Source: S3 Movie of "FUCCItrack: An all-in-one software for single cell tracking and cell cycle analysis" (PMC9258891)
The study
The authors present MATLAB-based software that segments, tracks and analyses cells carrying a two-colour cell cycle reporter, and try it on human breast cancer cell lines in 2D culture.

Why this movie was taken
It is an example of a second cell line besides the main MDA-MB-231 line. According to its caption the cells are MCF7-FUCCI2; the paper's movie numbering is inconsistent between text and captions, so the cell line is not fully certain. Single panel: nuclear fluorescence over a grey transmitted-light image (phase contrast, according to the paper). The reporter is nuclear: mCherry-hCdt1 (red) marks G1, mVenus-hGeminin (green) marks S/G2/M; nuclei with both look orange to yellow, and the authors class any mVenus-positive nucleus as S/G2/M. No treatment is mentioned. Widefield epifluorescence, 10x objective, one frame every 30 min; the printed clock runs from 0 to 93.5 h (of 94.0 h). Scale bar 50 µm.

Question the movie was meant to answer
How do the cells in this field, and the colours of their nuclei, change over about four days?

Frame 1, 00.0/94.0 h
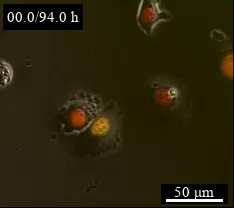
These are human breast cancer cells, probably MCF7, sparsely plated and reporting their cell cycle position through regulated protein destruction. In the FUCCI2 system, mCherry-hCdt1 builds up in G1 and is degraded after S phase begins, chiefly through SCF-Skp2. mVenus-hGeminin is destroyed by APC/C from late mitosis through G1, so it accumulates only once APC/C-Cdh1 shuts off near S-phase entry. A cycling nucleus should therefore go from mCherry alone, through overlap, to mVenus alone, then lose it at division. The movie tests whether these untreated cells do this over four days, and on what schedule.

The population looks unsynchronised but weighted toward G1 and the G1/S transition. The angular cell at the top and the flat, isolated cell hold mainly mCherry, consistent with G1. In the touching pair, one nucleus is mCherry-dominated, while its neighbour carries clear mVenus too, so it has probably just entered S; its dark patches are likely nucleoli excluding the reporter. The nucleus at the right edge also seems to carry both. The small mVenus-channel bead beside the isolated cell's nucleus is too small and refractile to be a normal nucleus; it may be debris or an apoptotic fragment. The rounded, granular cell at the left edge shows no reporter and may be dying. No cell is clearly in mitosis.

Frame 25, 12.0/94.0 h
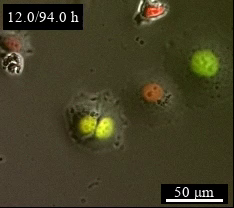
Three cells are moving from the G1/S overlap into S phase, the switch from APC/C-Cdh1 to SCF-Skp2 activity playing out over hours. The cell from the right edge is furthest along: its mVenus-hGeminin rises while mCherry-hCdt1 fades, leaving mVenus dominant by about 10 h, probably mid-to-late S or G2. Its nucleus is clearly larger than its neighbours', perhaps from higher ploidy or flatter spreading. In the touching pair, the initially mCherry-dominated nucleus gains mVenus more than fourfold and nearly matches its neighbour by 12 h, so they may be sisters with similar G1 lengths. Neither has lost measurable mCherry, so in these two cells hCdt1 clearance lags far behind hGeminin build-up, or synthesis keeps pace with destruction.

The isolated cell stays mCherry-dominated, but its nuclear mVenus begins to rise from about 10.5-11 h, so it is probably just shutting off APC/C-Cdh1. The motile top cell remains in G1. No division is visible.

The mVenus-channel bead was gone by 2 h, supporting debris. The left-edge granular body now lies beside a spread cell with an mCherry nucleus, so it may be a corpse or debris attached to that living cell.

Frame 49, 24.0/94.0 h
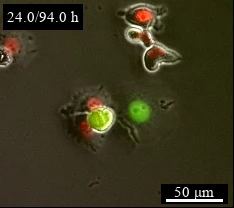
Cells now complete the cycle, and the mitoses share one order. One of the touching pair, the one that gained mVenus later, is filled with mVenus-hGeminin and rounding at 17 h and is two mCherry-only daughters by 18 h; they flatten by 20 h, as expected once APC/C destroys hGeminin and hCdt1 can accumulate. Its partner fills with mVenus at 23.5 h and is still round at 24 h, consistent with mitosis after nuclear envelope breakdown. The cell that entered S later therefore divides about 6 h earlier, so S/G2/M length differs even between these possible sisters. Both kept strong mCherry until rounding, so hCdt1 clearance is incomplete here, and overlap alone does not mean early S.

The large-nucleus cell enters mitosis at 22.5 h, when mVenus fills its contracting body and a taut fibre ties it to the top cell. It rounds and moves toward that cell, probably pulled by the fibre as its own adhesions release, and is pressed against it by 23.5 h. By 24 h the mVenus has vanished within half an hour and unequal, refractile bodies hold mCherry, so it has left mitosis, perhaps with uneven daughters.

The isolated cell passes steadily through overlap to mVenus dominance over 12 h, confirming S entry. The top and left-edge cells remain in G1, or may be arrested.

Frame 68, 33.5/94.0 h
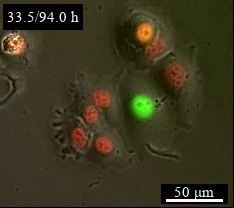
The divisions resolve into G1 daughters while two other cells enter S phase. The rounded, mVenus-filled partner of the pair becomes two mCherry-only daughters by 24.5 h. This fits rapid APC/C-driven loss of mVenus-hGeminin, while mCherry this early is probably largely inherited. All four daughters of the pair stay mCherry-only and spread as a contacting island, the older two already roughly 16 h into G1.

The large-nucleus cell's products spread as two cells with similar dim, large mCherry nuclei, so its division was orderly enough to yield two living daughters. A strand spans the gap between them until about 27.5 h, probably a late cytokinetic bridge. One daughter is pressed so closely against the top cell that from about 25 h her nucleus lies beneath the top cell's within one shared outline. Fusion or partial engulfment can't be excluded: MCF7 cells are known to be internalised by neighbours around mitosis (PMC5505699).

The top cell was not arrested, since its mVenus builds slowly from about 25 h and is obvious by 29 h. The left-edge nucleus follows from about 31 h, though the overlying refractile body makes this less certain. The formerly isolated cell keeps accumulating mVenus without dividing, consistent with late S or G2.

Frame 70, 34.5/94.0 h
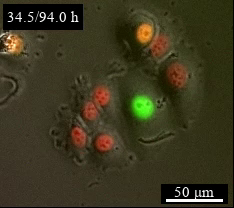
No cell changes cell cycle phase in this hour, as expected when the reporters take hours to build up or clear except at mitotic exit. The mVenus-dominant cell is still in interphase: its signal stays in a smooth nucleus with dark, nucleolus-like gaps, so the envelope is intact and mitosis has not begun. The four island daughters remain mCherry-only, so APC/C-Cdh1 is probably still destroying hGeminin.

The faster process is motility. The island's free outer margin reshapes its ruffles or blebs within each half hour, while the nuclei barely move, so the edges are probably exploring by actin turnover without net migration.

The large-nucleus daughter shifts slightly away from the top cell's nucleus, and a curved boundary now runs between them, making fusion less likely. At the left edge, the refractile body moves partly off the nucleus, exposing more signal from both reporters, which strengthens the case for S-phase entry there.

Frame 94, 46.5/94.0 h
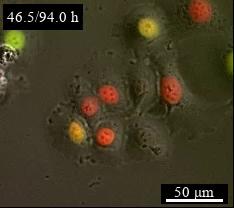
The mVenus-dominant cell finally divides, and its daughters pass through early G1 with almost no reporter. Its nucleus stays intact until 42.5 h. At 43 h mVenus-hGeminin fills a contracting body with retracting ends, so the nuclear envelope has probably opened within 30 min, and the cell is round by 43.5-44 h. By 44.5 h two refractile daughters have lost essentially all mVenus, again within half an hour, consistent with APC/C-driven destruction. By 46.5 h they have flattened, with barely detectable mCherry in their nuclei. Their mother had cleared nearly all her hCdt1, so they probably had little to inherit and must synthesise it anew. The contrast with the island's daughters, whose mothers kept strong mCherry, supports inheritance. From the first mVenus rise, this S/G2/M lasted roughly 33 h, which is long.

One island daughter, born at the 18 h division, gains mVenus from about 38 h while the other three, including her sister, remain mCherry-dominated, so G1 length differs even between sisters. The left-edge cell shifts to mVenus dominance, confirming S-phase progression, and the top cell follows more slowly.

The large-nucleus daughters brighten in mCherry as G1 continues. One migrates well away from the top cell, ruling out fusion. A cell carrying both reporters enters at the right edge.

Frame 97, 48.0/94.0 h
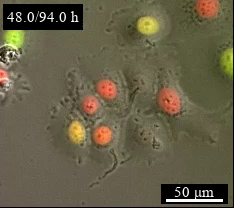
A second island daughter is now crossing from G1 into S phase. The lower nucleus gains mVenus-hGeminin on top of its mCherry, while the two mCherry-only daughters beside it do not change, so this is more than the brighter background at 48 h. It trails the first daughter by roughly 7 h. The two had different mothers, which divided at 18 h and by 24.5 h, so each spent about 20-21 h in G1 and the lag is mostly the mothers' stagger carried forward. The first daughter's sister, equally old, is still mCherry-only, so this similarity is not general. The first daughter and the top cell shift further toward mVenus.

The newborn pair stays nearly reporter-free more than 3 h after division, which fits slow hCdt1 build-up and mCherry maturation. Their nuclei already show distinct dark, nucleolus-like bodies, so interphase structure has returned well before the G1 reporter.

The lower large-nucleus daughter keeps migrating, its nucleus moving away from the top cell behind a long, broad protrusion. A ruffling cell with an mCherry nucleus enters at the left edge.

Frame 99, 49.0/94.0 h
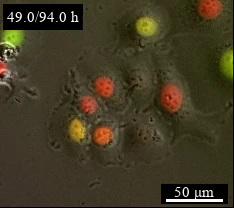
No cell changes cell cycle phase in this hour, and motility dominates again. The newborn pair remains almost reporter-free at least 4.5 h after division, with no more than a hint of nuclear mCherry. APC/C-Cdh1 is therefore probably still keeping hGeminin low while hCdt1 builds up slowly. Deeper mCherry in the other G1 nuclei mostly follows the darker transmitted-light background, so it is not evidence of accumulation. The two island daughters carrying both reporters and the top cell continue in S/G2/M without a clear shift.

At the lower margin, the thin, dark strand beneath the second S-entering daughter is gone within 30 min, and a similar thread then lies across and beside her nucleus. It is probably one loose fibre carried along by the cell surface, rather than a protrusion or a retraction fibre; the margin it left is a ruffled lamella reaching toward the lower newborn cell. The left-edge visitor also remodels its protrusions, probably by local actin assembly and retraction, while the island's nuclei shift only slightly.

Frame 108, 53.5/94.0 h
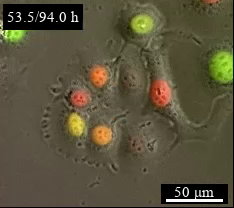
A third island daughter is entering S phase, while two others move deeper into it. The uppermost daughter gains mVenus-hGeminin gradually from about 50 h, some 25 h after her birth, as APC/C-Cdh1 presumably shuts off. The fourth island daughter and the lower large-nucleus daughter stay mCherry-dominated, so the brighter background at 53.5 h cannot explain this change. The fourth daughter has now spent about 35 h in G1, although her sister left it after about 20 h.

The top cell and the right-edge cell become mVenus-dominant, consistent with continuing hCdt1 clearance. Both nuclei remain intact, so neither has entered mitosis.

At least 9 h after division, the newborn sisters begin to differ: the lower nucleus shows faint mCherry by 53 h, while the upper stays almost reporter-free. This supports slow resynthesis of hCdt1, at unequal rates.

The lower large-nucleus daughter stretches into a spindle shape, her upper process again reaching the top cell while the other end keeps a broad protrusion. Her sister, still mCherry-only, leaves across the upper edge by about 53 h, and the left-edge visitor's nucleus leaves the field by 50 h.

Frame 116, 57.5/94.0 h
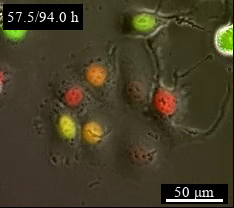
The right-edge cell enters mitosis. Its mVenus-hGeminin is confined to the nucleus through 55.5 h, but by 56 h it fills the whole cell, including branching arms, so the nuclear envelope has probably broken down within 30 min. Adhesions then release and the cortex contracts: the cell pulls in its thin, wide lamella and is round by 57 h, trailing fibres to the substrate and to the large-nucleus daughter. One fibre has detached by 57.5 h. mVenus remains high about 1.5 h after breakdown, so APC/C has probably not yet been released to destroy hGeminin.

The retracting arms reach the large-nucleus daughter, so part of the broad protrusion I assigned to her may have been this neighbour's lamella. She becomes more compact as the contact is lost.

The top cell draws in its margin but keeps an intact, mVenus-dominant nucleus. Three island daughters continue shifting toward mVenus, while the fourth stays in G1. The upper newborn sister now also shows faint mCherry, catching up with the lower.

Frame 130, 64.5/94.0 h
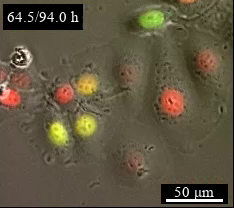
Two more cells leave mitosis, confirming that APC/C-driven hGeminin loss is quick once it starts. The round right-edge cell loses its mVenus-hGeminin between 57.5 and 58 h and is already two-lobed. The visible daughter, with a dim mCherry nucleus, respreads over the next hours, while her presumed sister passes out of view. The left-edge cell spills mVenus through its cytoplasm at 60 h, probably at envelope breakdown, is round by 60.5 h, and by 61.5 h has divided into mCherry-only daughters, whose two dim nuclei are clear by 63 h. Its refractile body moves with them, supporting attached debris. Having gained mVenus around 31 h, this cell also spent roughly 30 h in S/G2/M. A separate, brighter mCherry cell has come in beside it from the left edge and ends up carrying a small refractile bead.

The top cell is slower still: about 40 h after first gaining mVenus, its nucleus remains intact. Three island daughters move further toward mVenus while the fourth stays in G1, and the newborn sisters remain only faintly mCherry-positive some 20 h after division. The lower large-nucleus daughter's thick, curved margin flattens as the gaps to her neighbours close, probably by lamellar spreading.

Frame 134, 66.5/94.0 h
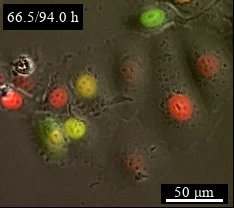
The island daughter furthest into S/G2/M is entering mitosis. Her mVenus-hGeminin stays in a compact nucleus through 66 h, then by 66.5 h spreads through the cytoplasm and outlines her still-flattened body, so the nuclear envelope has probably broken down or become permeable within 30 min. The former nuclear area keeps a smaller, mCherry-rich patch, perhaps because hCdt1 disperses more slowly or partly stays with chromatin. Rounding has yet to follow, the same order as in the right-edge cell; an interphase nuclear rupture remains possible until she divides. If this is mitosis, she spent roughly 28 h in S/G2/M, having been the first of the four to gain mVenus, close to the left-edge cell's 30 h.

Her neighbour moves closer with its nucleus intact, while the third daughter drifts slightly further toward mVenus. The fourth stays in G1, and the top cell, about 42 h after gaining mVenus, still has not divided. Beside it, a nucleus half outside the upper edge is gaining mVenus over its mCherry; it may be the large-nucleus daughter that left there at about 53 h, but the gap in view prevents a firm link.

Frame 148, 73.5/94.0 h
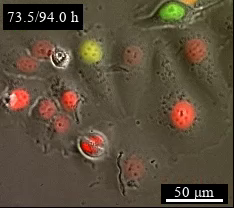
Both leading island daughters complete mitosis about 6 h apart, so the mVenus-hGeminin spread seen at 66.5 h was envelope breakdown, not nuclear rupture. That cell is round at 67 h and by 67.5 h is two rounded daughters with little mVenus; by 69 h they have flattened with mCherry-only nuclei. Her neighbour keeps an intact nucleus through 71.5 h, is round and mVenus-filled at 72-72.5 h, and by 73 h is two separate round daughters with mCherry but almost no mVenus. At 73.5 h they have begun to flatten against each other, the bar between them marking their new contact. APC/C therefore clears most hGeminin within about half an hour, before the daughters respread, while much hCdt1 is inherited. Their S/G2/M phases lasted about 29 and 27 h.

The third daughter shifts further toward mVenus, while the fourth and the lower large-nucleus daughter remain mCherry-dominated, about 55 and 50 h after birth, so a G1 arrest is possible. The top cell retracts its margin but keeps its nucleus intact some 49 h after gaining mVenus, which suggests a G2 delay.

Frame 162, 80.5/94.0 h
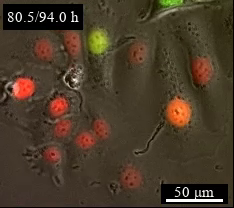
The lower large-nucleus daughter leaves G1 after roughly 52 h, so she was not arrested. Her strongly mCherry-positive nucleus starts gaining mVenus-hGeminin at about 76 h and carries both reporters clearly by 80.5 h. Neighbouring mCherry nuclei do not shift this way, so she is probably shutting off APC/C-Cdh1 at G1/S, before much hCdt1 is cleared. The fourth island daughter is still mCherry-only, about 62 h after birth.

The newly divided island cell's two mCherry-only daughters are flattening by 74 h and settle into the island. The third daughter loses more mCherry relative to mVenus, as S/G2 progression predicts.

The right-edge daughter's nucleus first tapers along her long process, then advances about 18 µm between 79.5 and 80.5 h. This suggests cytoskeletal forces moving the nucleus during migration. The top cell, mVenus-dominant and still undivided some 55 h after gaining hGeminin, is sliding out of view.

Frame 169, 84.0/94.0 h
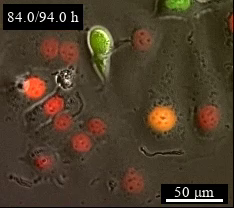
The third island daughter is entering mitosis, with envelope breakdown and loss of adhesion now close together. Her margin is already drawing in by 83.5 h around a compact, mVenus-dominant nucleus. By 84 h mVenus-hGeminin fills a bright-edged teardrop with a retracting tail, so the nuclear envelope has probably opened within that half hour while the cortex contracts. hGeminin is still abundant, suggesting APC/C has not yet begun destroying it. She spent about 34 h in S/G2/M, longer than her two island neighbours.

The lower large-nucleus daughter gains more mVenus while keeping much mCherry, which strengthens the case for S-phase entry. The bright, bead-carrying mCherry cell now follows: its mVenus has been rising since about 81 h, after at least 20 h in which it showed only mCherry. The right-edge daughter's nucleus advances a further 40 µm or so, fastest at first, then stops beside the large-nucleus daughter by about 83 h, so the migration is a burst, perhaps ended by contact.

The top cell has come slightly back into view rather than leaving, its nucleus apparently intact about 59 h after gaining hGeminin.

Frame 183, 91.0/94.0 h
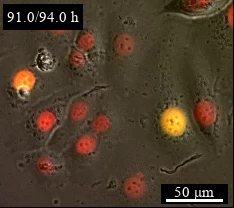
The last two long-delayed cells leave S/G2/M. The third island daughter is round and mVenus-filled at 84.5-85 h, and by 85.5 h two small rounded daughters sit in its place with mCherry and almost no mVenus; they later flatten. From envelope breakdown to two daughters took about 1.5 h, and APC/C again cleared hGeminin before respreading. The top cell, still flat at 87.5 h, is round and mVenus-rich at 88.5 h. By 90 h a bright-edged cell with an mCherry-only nucleus lies nearby, spreading at 91 h. It is probably her daughter, though the field edge hides the division itself. If so, her delay in S/G2/M was reversible, with roughly 64 h spent there.

The lower large-nucleus daughter's mVenus steadily catches up with her mCherry, confirming S-phase progression. The bright mCherry cell carrying a small refractile bead keeps gaining mVenus too, so its S entry is now clear. It came in from the left edge beside the dividing left-edge cell and is not one of that cell's dim daughters. The right-edge daughter stays in G1 beside the large-nucleus daughter, consistent with contact-limited migration.

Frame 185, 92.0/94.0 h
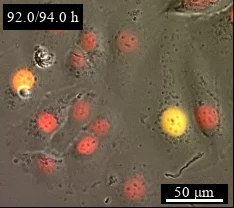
No cell divides or enters a new phase in this hour; two cells continue through S phase. The bead-carrying cell's mVenus-hGeminin rises a little further against her mCherry-hCdt1. Neighbouring mCherry-only nuclei turn paler with the brighter background but do not shift this way, so this supports her S entry, with APC/C-Cdh1 probably off and hCdt1 not yet cleared. The lower large-nucleus daughter changes only slightly toward mVenus, and her nucleus remains intact with dark nucleoli. The other visible nuclei stay in G1, including that of the top cell's probable daughter, whose bright edge thins as she probably keeps spreading.

The cell surfaces move faster than the reporters. A long, dark thread at the island's upper margin swings and shortens by 91.5 h, then is only a small knot by 92 h, while nearby nuclei barely move. It is sharper and more uniform than a ruffle and resembles another thread lying free on the cells nearer the large-nucleus daughter, so it is probably a loose fibre carried by the cell surface, although a fold of membrane is possible. The right-edge daughter's nucleus rounds slightly and shifts only a few micrometres, so her migratory burst has not resumed.

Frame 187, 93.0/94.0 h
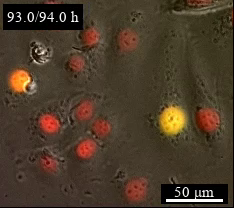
No cell divides or changes phase in this hour. The bead-carrying cell and the lower large-nucleus daughter keep both reporters in intact nuclei, consistent with continuing S phase, with no mVenus-hGeminin gain beyond the change in background. The other visible nuclei remain mCherry-only, so APC/C-Cdh1 is probably still active in them.

Movement is faster than the reporters again. The third island daughter's two progeny, born at 85.5 h, move apart above the island, their nuclei going from about 17 to 26 µm between centres. Both stay round and in G1, so these sisters are probably spreading and migrating apart after division. At the island's upper margin, where a knot lay at 92 h, a branched dark thread crosses one nucleus by 92.5 h and is a short curved piece by 93 h. It crosses the cell without deforming the nucleus, so loose fibrous debris is more likely than a rebuilt ruffle. The refractile bead travels several micrometres around the S-phase nucleus, so it is probably attached to the cell surface, or held loosely, rather than fixed to the nucleus.

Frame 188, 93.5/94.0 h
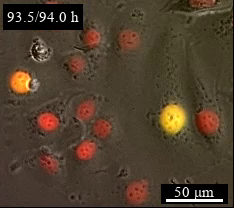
No cell divides or changes phase in this last half hour. The bead-carrying and lower large-nucleus cells keep both reporters in intact nuclei, consistent with S phase, while the other visible nuclei remain mCherry-only.

The cell surfaces still shift. The dark thread over the island is gone, leaving a thin curved boundary between neighbours, as expected if it was a loose fibre rather than part of either cell. The two G1 sisters above the island stay about 26 µm apart, so their separation has paused. The bead shifts slightly around its nucleus again, fitting loose surface attachment. The top cell's probable daughter loses more of her bright edge as she flattens.

The field therefore ends mostly in G1, with more cells than it began with. Cells followed through a full cycle kept the expected order, with mVenus-hGeminin gained over hours and lost within about half an hour around mitotic exit. Timing was uneven: where both ends were seen, S/G2/M took roughly 27 to 64 h. G1 ranged from about 20 h to 52 h, and the fourth island daughter is still mCherry-only some 75 h after birth, although her sister left G1 after about 20 h. These reporters cannot reveal why.

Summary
The reporters read out two alternating destruction programmes. APC/C removes mVenus-hGeminin from late mitosis through G1, and SCF-Skp2 is known to remove mCherry-hCdt1 after S-phase entry (PMC10958192). The field begins with five reporter-positive nuclei, mostly in G1 or G1/S. The touching pair divides by 18 h and 24.5 h, the large-nucleus cell by 24 h, and the isolated cell by 44.5 h. The right-edge and left-edge cells follow by 58 h and 61.5 h, then three island daughters by 67.5, 73 and 85.5 h, and probably the top cell near 90 h. Each transition has its own speed: mVenus builds over hours and spills through the cell within about 30 min as the envelope probably opens. Daughters appear 1-2 h after the spill, and most mVenus disappears within the last half hour before that. mCherry fades gradually and often incompletely; in the touching pair it hardly fell before division. At 93.5 h, two cells carry both reporters, consistent with S phase, while about a dozen visible nuclei, some partly out of view, are mCherry-only.

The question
The movie answers the question clearly for this field. Cells multiply through repeated division, and followed nuclei go from mCherry alone, through overlap, toward mVenus, then return to mCherry or near-darkness after mitosis. The frames at 0 and 93.5 h show the increase; 46.5 h shows G1, overlap, mVenus-dominant and nearly reporter-free nuclei together; 22.5-23.5, 43-44, 57.5 and 84 h show mVenus filling mitotic cells. The schedule is only partly answered. Where both ends were seen, S/G2/M took about 27, 29 and 35 h in three island daughters, 30-33 h in the left-edge and isolated cells, and probably 64 h in the top cell. One of the touching pair, already faintly mVenus-positive at 0 h, divided by 18 h, so shorter phases occur. G1 took about 20, 21 and 25 h in those island daughters and 52 h in one large-nucleus daughter. Few cells were followed, and some left or entered the field. Neither S from G2 nor G1 from quiescence can be separated.

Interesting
1. The isolated cell's daughters were almost reporter-free at 46.5 h, then brightened steadily in mCherry to the end. Across divisions, daughters' early mCherry roughly followed what their mothers kept: strong in the touching pair, weaker in the large-nucleus cell, nearly none here. This favours inherited hCdt1 plus slow synthesis, with moderate confidence, since expression level is itself heritable. Bleaching mCherry in mitosis and measuring recovery would separate them. Tracking software could miss such cells.

2. The top cell kept an intact nucleus for more than 60 h after first gaining mVenus, then rounded. This suggests a reversible S or G2 delay, perhaps from replication stress or light damage. The delay is well supported, although division at the field edge is inferred; the cause is unknown. Live PCNA, a damage reporter and lower light doses would test it.

3. Two daughters of the 18 h division part company: one entered S after about 20 h, while her sister was still mCherry-only 75 h after birth. In other cells, damage in the mother's S phase raises p21 and can arrest one sister alone (PMC5364389). That could apply here, but only tentatively. A long but reversible G1 also occurs, as in the large-nucleus daughter. A live p21 or CDK2 reporter would test both.

